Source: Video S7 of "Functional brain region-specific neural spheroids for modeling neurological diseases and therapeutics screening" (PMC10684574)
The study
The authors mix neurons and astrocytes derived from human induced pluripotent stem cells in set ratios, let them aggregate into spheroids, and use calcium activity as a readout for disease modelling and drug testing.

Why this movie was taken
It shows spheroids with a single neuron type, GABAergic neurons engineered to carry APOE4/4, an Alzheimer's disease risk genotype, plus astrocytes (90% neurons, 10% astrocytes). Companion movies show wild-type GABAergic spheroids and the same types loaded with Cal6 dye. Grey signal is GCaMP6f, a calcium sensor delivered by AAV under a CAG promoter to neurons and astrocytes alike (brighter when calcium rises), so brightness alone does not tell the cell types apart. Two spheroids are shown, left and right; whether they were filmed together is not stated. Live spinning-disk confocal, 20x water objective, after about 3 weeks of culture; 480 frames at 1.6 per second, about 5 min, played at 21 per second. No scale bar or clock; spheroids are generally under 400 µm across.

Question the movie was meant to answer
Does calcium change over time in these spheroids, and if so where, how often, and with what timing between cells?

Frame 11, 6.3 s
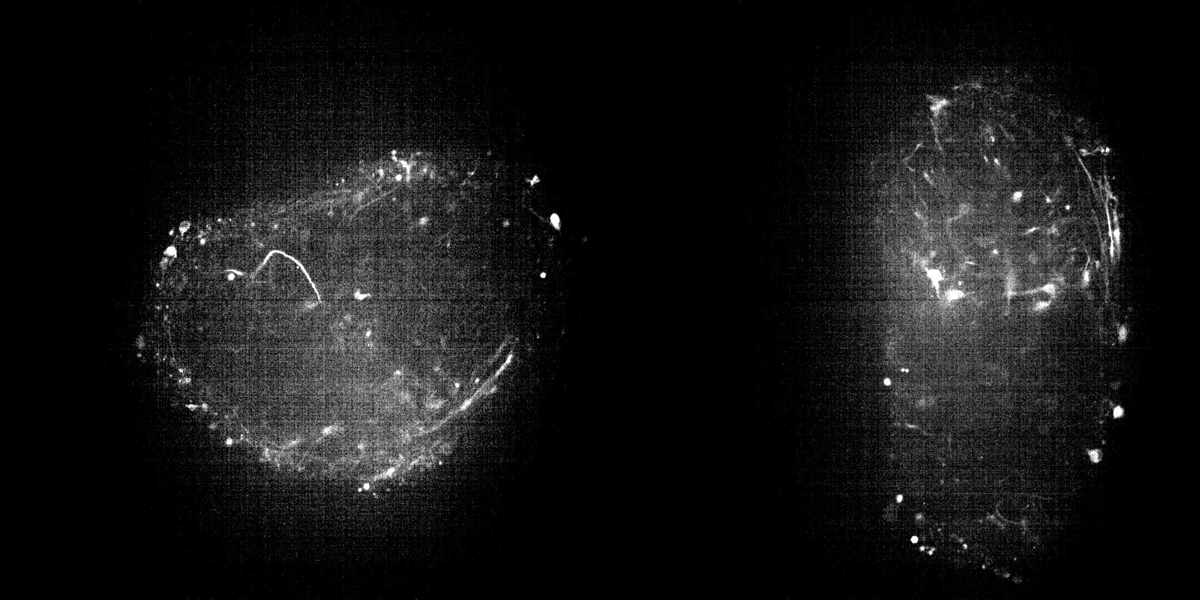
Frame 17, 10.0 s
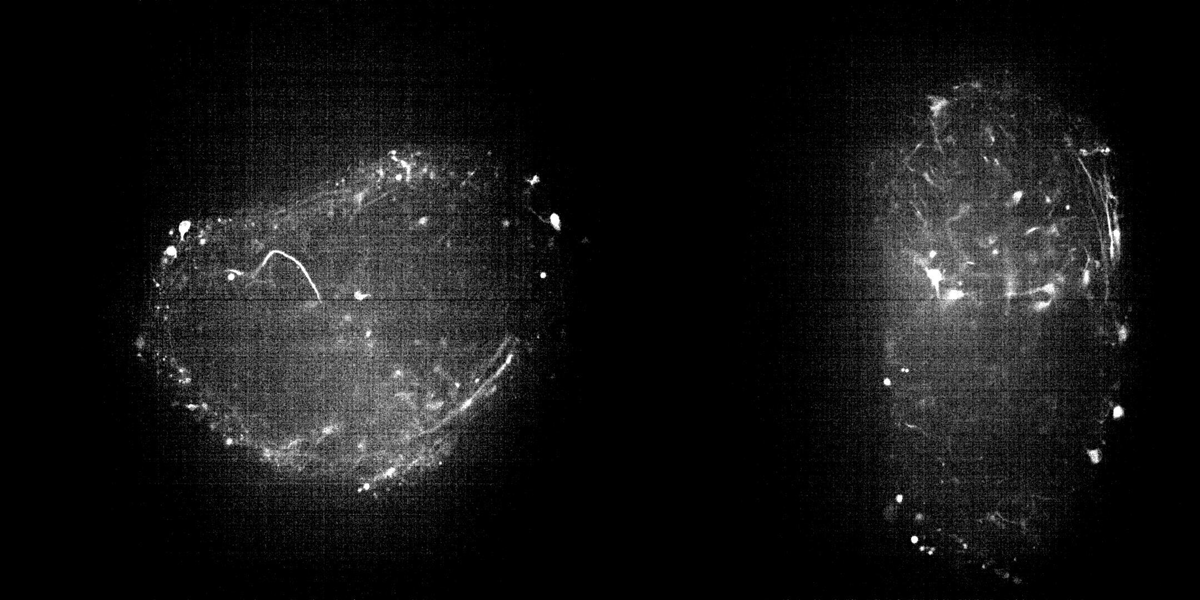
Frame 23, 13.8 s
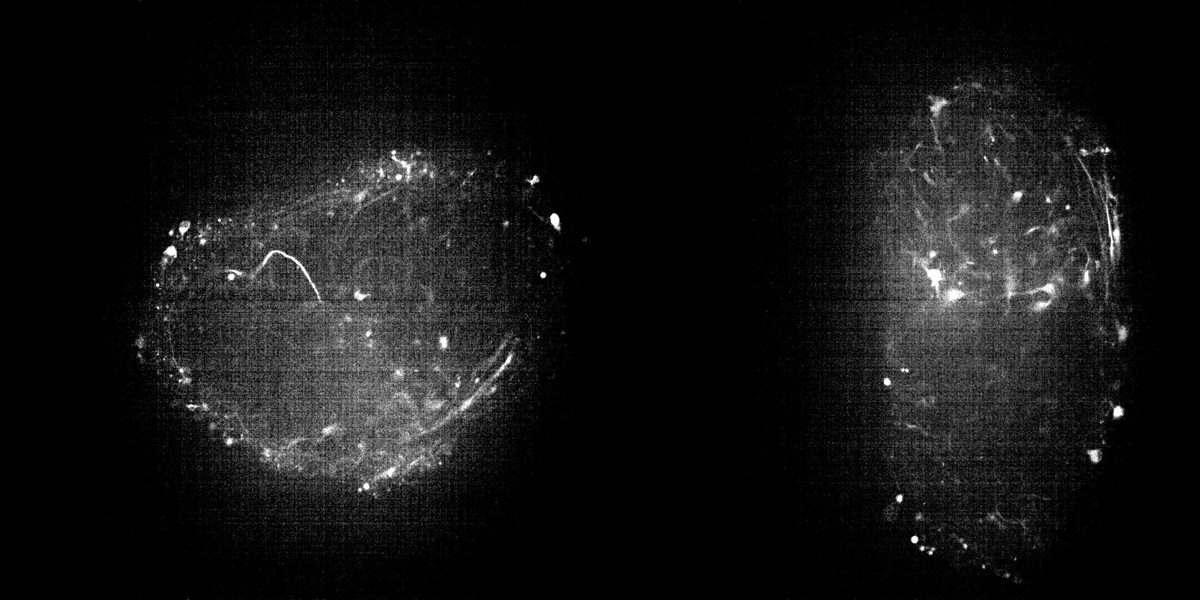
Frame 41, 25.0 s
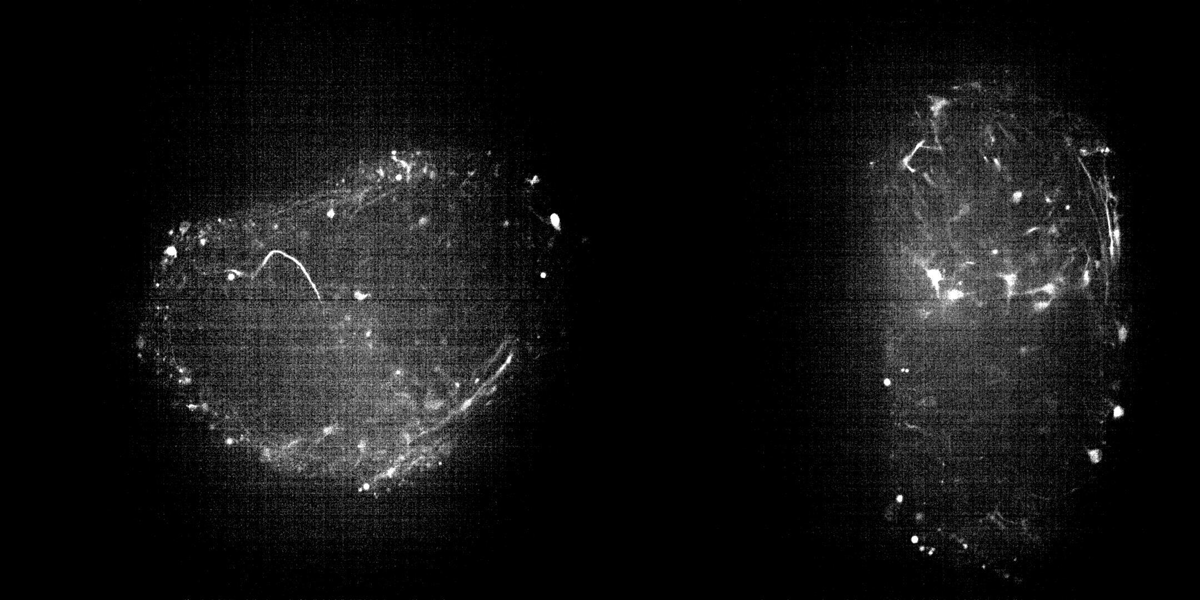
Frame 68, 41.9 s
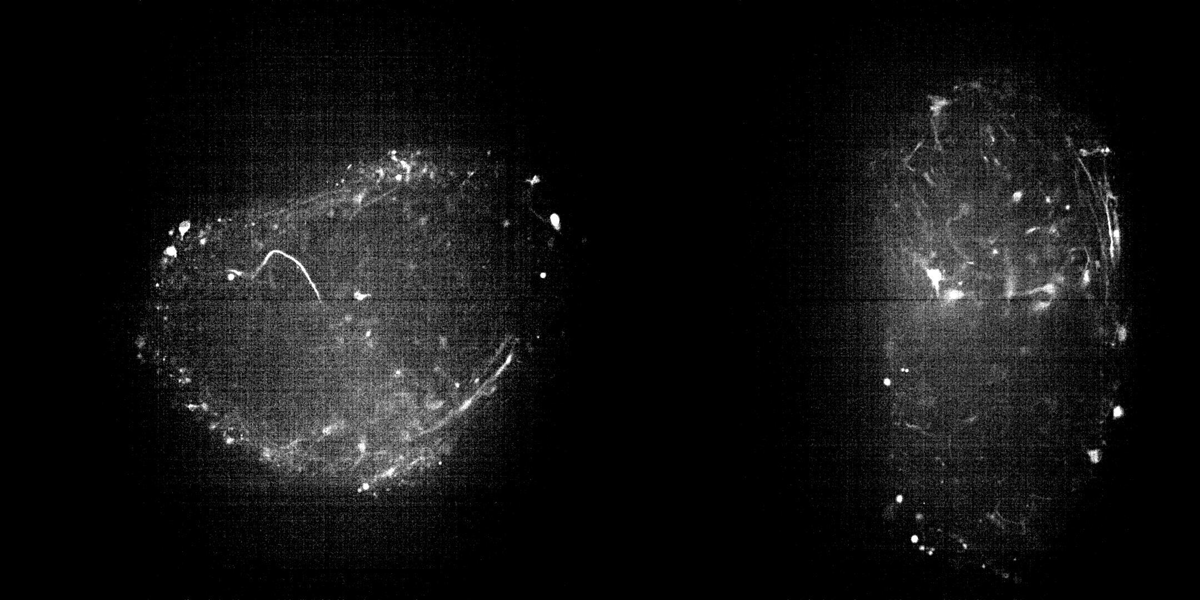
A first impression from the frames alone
Regular 25 s joint calcium rhythm confined to one half of a GABAergic-astrocyte spheroid. Seen: twelve joint loadings, about 6 to 9 s each, start 21 to 29 s apart. The sparser half of the same tissue does not follow, and steady bright bodies within the active half do not change, so a focus shift is unlikely. Established: a network of mature, purely inhibitory neurons is not expected to burst together easily. Inference: depolarizing GABA, gap junctions, an astrocyte network or a pacemaker cell could drive it. The sharp regional limit suggests that coupling, or the pacemaker, stops at the border.

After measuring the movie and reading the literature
Local 25-second calcium rhythm in inhibitory-neuron spheroid
In one of eight filmed balls of human inhibitory neurons, a type its authors class as unsynchronised, 11 of 60 active spots and the haze around them brighten together about every 25 seconds in one half of the imaged plane, while none of 24 spots in the other half joins in.

What is untested comes first: no drug, cell marker or fast recording exists for these spheroids, so the cause of the rhythm cannot be settled here, and the rhythm itself rests on one spheroid of eight.

Inhibitory neurons alone are not expected to fire together in a mature network, and the source says its GABAergic spheroids do not synchronise. In the right spheroid of this movie a minority do. One small spot brightens twelve times in five minutes, every 24.6 +/- 1.6 s, for 7-9 s. Eleven of 60 active spots, itself included, share its timing above r=0.5 after background removal; none of 60 do in the left spheroid, which was filmed separately. Five or six are secure. The weaker ones do not beat a strict time-shift test, which is itself inflated by the rhythm's regularity. Strong members keep r=0.64-0.92 after subtracting a local ring, up to about 200 pixels away, with their own timing and event sizes, so stray light from one source does not explain them.

The regional limit holds in this plane: 10 of 31 spots above row 270 follow, against 0 of 24 below row 306 and 0 of 756 grid sites, with demonstrated sensitivity. It is not a stitching edge; the dark line is the camera's mid-line, and the rhythm fades before it. But most upper spots (21 of 31) keep their own time, and the ensemble may simply leave the focal plane. Two lower spots and two border spots run opposite to the rhythm; the clearest falls short of significance.

The reader's further interpretation is only partly supported. A pacemaker is not: the haze slightly leads the seed, and delay does not grow with distance. Nor is the effect particular to APOE4: co-active groups stand out in five of eight spheroids, both wild-type GCaMP ones included, at other tempos.

The likeliest account is a locally coupled neuronal group. A glutamatergic minority is plausible: 10-15% was described for this supplier's cells, and the source's stains show some vGluT. Depolarising GABA, gap junctions (known to synchronise another human spheroid) and astrocytes remain open.

The figures and passages opened report spheroid-wide averages, which can hide such a subset; Supp. Fig. 5a plots a faster ripple without comment. The nearest paper opened shows bursts with fewer participants as interneurons increase, whereas another finds almost no bursts in interneuron-rich cultures. What is left as new is a regular, local subset rhythm in one spheroid: real but modest. First test: a glutamate blocker, then gabazine.

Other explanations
1. Astrocyte network, about 0.25. For: slow 7-9 s events, CAG-driven sensor also in astrocytes, seconds-long lags. Against: CV 0.06 with a shared period over about 200 px is unusual for astrocytes (established knowledge); the supplement found no astrocyte effect on GABAergic synchrony. Not excluded.

2. Branches of one or a few large cells, about 0.15. For: thin processes are among the correlated pixels; cell number unproved. Against: separated spots with different lags and dropouts, e.g. (946,212) rises strongly in only about 3 of 12 events.

3. Out-of-focus light from one bright source, under 0.05 for discrete spots, likely for part of the haze. For: raw correlation map is broad. Against: ring-subtracted r 0.64-0.92, differing amplitudes and lags, one spot about 197 px away.

4. Focus, drift, illumination, stitched halves, under 0.03. Against: checks.

5. Independent oscillators aligned by chance, under 0.02 for the 5 or 6 strong members. Against: 12 cycles in register. Weak members could include chance cases (shift null).

6. For the border alone: the ensemble simply ends or leaves the plane, about 0.4. For: fixed plane at 55 um, lower half dimmer with fewer labelled structures. Against: sensitivity adequate for labelled in-plane spots. A functional barrier is untested.

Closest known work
Nearest opened: PMC8326976 (passages). Rat cortical networks with more interneurons have bursts with fewer participants. Same: partial participation. Differs: many glutamatergic cells, 2D.

PMC12607754 (opened, passages): human LUHMES spheroids with gap-junction-synchronised calcium oscillations insensitive to GABA and glutamate drugs. Differs: dopaminergic-like, chemically induced, about 0.2 Hz, culture-wide.

PMC10684574 (source, opened): same preparation, calls GABAergic spheroids non-synchronous.

PMC8395001 (opened, passages): iCell GABA neurons, 10-15% glutamatergic, AMPA/NMDA receptors, TTX-sensitive spikes. Differs: 2D electrophysiology.

PMC12790722 (opened, passages): mouse cultures with 80% PV/SST neurons show almost no network bursts. Points against an inhibitory-only network rhythm.

PMC12745381, PMC12265733 (opened, passages): GABA neurons limit local participation; lentiviral Ascl1/Dlx2 induction also yields glutamatergic cells.

PMC5572250, PMC7581002: abstract openings only.

Left as new: a near-regular 25 s subset rhythm (11/60 ROIs, one spheroid) within a preparation reported as asynchronous.

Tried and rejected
Tile edge at y=300: rejected. Out-of-focus bleed as the whole explanation: rejected. Motion: rejected. Hidden in-phase rhythm in the lower half after background removal: not found, injection test positive. Radial wave from the seed: not supported. Synchrony specific to APOE4: not supported, both wild-type GCaMP spheroids have groups. Circular-shift null: too strict for periodic traces, and weak members fail it. Antiphase cell: not significant.

